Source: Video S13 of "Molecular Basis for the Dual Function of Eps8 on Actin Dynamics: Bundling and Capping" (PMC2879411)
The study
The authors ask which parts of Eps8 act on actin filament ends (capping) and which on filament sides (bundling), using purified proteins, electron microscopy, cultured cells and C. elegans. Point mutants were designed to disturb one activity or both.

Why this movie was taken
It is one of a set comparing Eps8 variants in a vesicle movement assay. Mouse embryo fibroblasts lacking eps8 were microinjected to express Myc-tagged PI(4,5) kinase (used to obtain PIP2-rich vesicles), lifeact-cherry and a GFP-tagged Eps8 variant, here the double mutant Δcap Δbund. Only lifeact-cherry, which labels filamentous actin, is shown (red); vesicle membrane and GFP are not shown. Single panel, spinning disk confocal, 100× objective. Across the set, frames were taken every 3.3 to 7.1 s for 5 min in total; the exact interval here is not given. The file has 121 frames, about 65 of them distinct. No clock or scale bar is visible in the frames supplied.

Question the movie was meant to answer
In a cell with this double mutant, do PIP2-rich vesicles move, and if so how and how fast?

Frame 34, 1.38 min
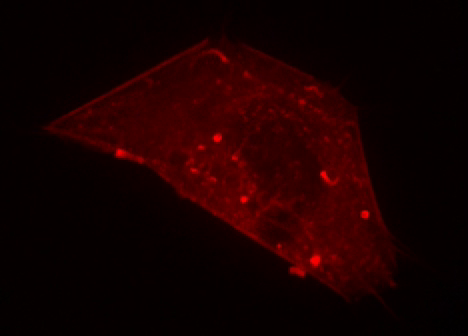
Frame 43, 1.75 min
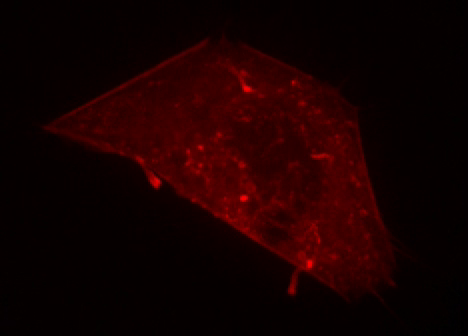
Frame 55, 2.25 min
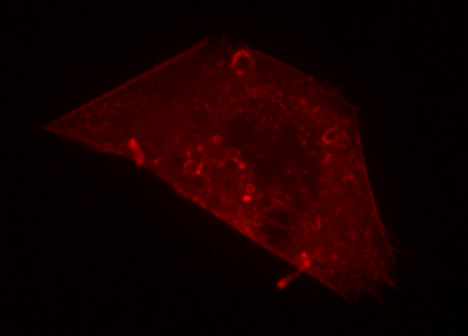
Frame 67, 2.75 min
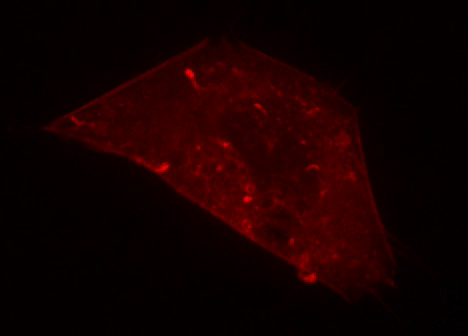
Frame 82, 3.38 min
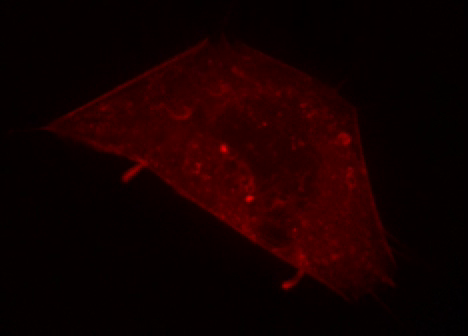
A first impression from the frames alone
Path curvature flips sign in long alternating stretches, then winds into a nearly full inward spiral. Seen: the comet bends one way under the cortex (1.12–1.75 min). After the apparent reversal it makes a horseshoe in the opposite sense (2.12–2.25), bends back the first way (2.42–2.75), then turns steadily in the opposite sense through roughly a full circle (2.75–3.38), with a shrinking radius as its actin dims. Randomly placed filament growth would give irregular turns, whereas these stretches each last about half a minute and alternate. Established: Listeria and coated beads can make circles, S-curves and serpentine tracks, explained by an off-axis push combined with slow rotation of the cargo. Inference: a soft vesicle may carry an actin-generating patch that slowly rotates around its axis, or the path may be a helix flattened into one focal plane. The final tightening suggests that the off-axis push outlasts the forward push as assembly fails. This differs from the notes' simpler account of uneven growth plus cortical deflection, because the last circle closes away from the cable. The weak point is continuity of the vesicle at 1.83–2.12 min.

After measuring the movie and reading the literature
Actin comet steers left, then right, in long curves
One vesicle pushed by an actin tail bends one way for about half a minute and then the other; one comet in a second cell and one hard bead outside cells also reverse their bend, so the weaving is probably an ordinary feature of actin propulsion, though its cause was not tested.

The cause of the weaving could not be tested: membrane, nucleator and depth are not shown. What can be checked is the path, because an actin tail stays roughly in place behind its vesicle and fades. About 44 frames of Video S13 are distinct, 7 s apart.

For this one comet the first reader was right about the main shape. It bends clockwise under the cell edge, goes nearly straight, makes a sharp counter-clockwise turn and a horseshoe, swings clockwise, then counter-clockwise through 229 degrees. The main arcs last roughly 20-35 s. A single bent tail in frame 49 supports the doubtful join near 2 min, but a second vesicle is not excluded. The reader was wrong that the last circle is a steady inward spiral: a clockwise kink breaks it, the fitted radius first grows, and tightening rests on the last dim frames. Same-sense turns cluster only weakly against shuffled order (p about 0.025-0.05, one selected track), and there are too few cycles to speak of a period.

Two comparisons bear on the cause, each a single object. In dCap S11 one comet turns about 110 degrees one way as far as a stress fibre, then about 220 degrees the other way in the cell interior. In S4, the only bead movie opened, a hard bead outside cells curves one way, then the other, then back, over minutes rather than half-minutes. So a change of sense needs neither a soft membrane, nor a cell cortex, nor the double mutant; rotation of the cargo remains possible. Long reversals were thus found in 2 of 5 movies opened, with the other three not measured for them.

Cell edges may add turns: all three closest approaches lie within strong turns away from the edge, including the start of the last circle. But a smooth path beside a wall must turn away, and curvature is about as strong far from the edge.

I favour ordinary steering by an uneven tail, at about 0.6. The nearest opened paper, PMC3486854, gives this mechanism for beads, but its simulated curvature memory is shorter than a micron, which counts against a complete explanation. What is left as new is one example in a living cell.

The source paper measures speed; Figs 7 and S7A display curved tails, and no passage found discusses their shape. This is a real but probably ordinary behaviour, of low interest until many comets are tracked in depth with a nucleator label.

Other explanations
1. Deflection by the cell edge. For: 3 of 3 closest approaches to the cable (9, 8, 5 px) lie within a strong turn, and all traced pixels within 18 px turn away from it. The last circle starts 5 px from the cable, so the first reader dismissed this too firmly. Against: a smooth path near its closest point to a wall must turn away, so the test is partly built in; mean curvature is hardly larger within 12 px (3.48 deg/px) than at 35-60 px (3.23), where the path turns back towards the edge (only 16% away); the 57-64 arc stays 22 px or more away. Probably contributes; sole cause about 0.15.
2. Slow rotation of the cargo or of its nucleating patch, or a flattened helix. For: gives long alternating arcs. Against: no regular period shown; a hard bead also does it, which removes the need for softness but NOT rotation, since a bead can spin. In PMC3486854 simulated spherical beads rarely rotate. Untested; about 0.15.
3. Two vesicles joined at frames 46-52. Against: the continuous bent tail in frame 49. About 0.15 as a tracking caveat (not exclusive of the causes above); the later reversals (57-64, 64-79) would remain.
4. Independent random turns per frame: about 0.1; weakly disfavoured (p 0.025-0.05, selected track).
5. Circling a hidden organelle. For: frames 25-37 and 57-64 fit circles of R 19.8 and 22.6 with nearby centres (210,72) and (209,64). Against: inside/outside brightness 0.89-1.00 in that circle; the second circle is darker inside (0.81-0.95), which an unlabelled body could also give. Not excluded; unlikely.

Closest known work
Nearest: PMC3486854 (opened in passages). Same: curved trajectories of actin-propelled spherical beads, simulated and compared with experiment, with a review of helical paths from a persistent off-centre force, widely varying curvature with long-range correlation, and non-Gaussian curvature. Differs: beads and theory. What is left as new is small: one vesicle in a living fibroblast with arcs of 20-35 s that change sense.
PMC2738636 (opened in passages): mentions beads changing direction or taking curved paths; its subject is symmetry breaking.
PMC3236215 (opened in passages): comets induced by Listeria or PIP5-kinase; length and speed; microtubules as a barrier; no path curvature in the returned passages.
PMC2921345 (not opened, search only): motile vesicles with N-WASP and Toca-1.
From memory, not found by the searches and not tested: kinematic work on Listeria circles and S-curves.

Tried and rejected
Repeated frames: only distinct frames were used. Bleaching as the cause of the final dimming: whole image falls about 3% while the tail falls 119 to 34; focus change not excluded. Automatic tail tracing finds the horseshoe at frame 55 and the kink at 79 but also picks up merged blobs and cables, so rates are rough and variants were not compared. Organelle inside the circle: no clear sign. Periodicity: too few cycles. Physical radii: no scale bar. All 40 calls were used, so no further test could be run at the recheck.

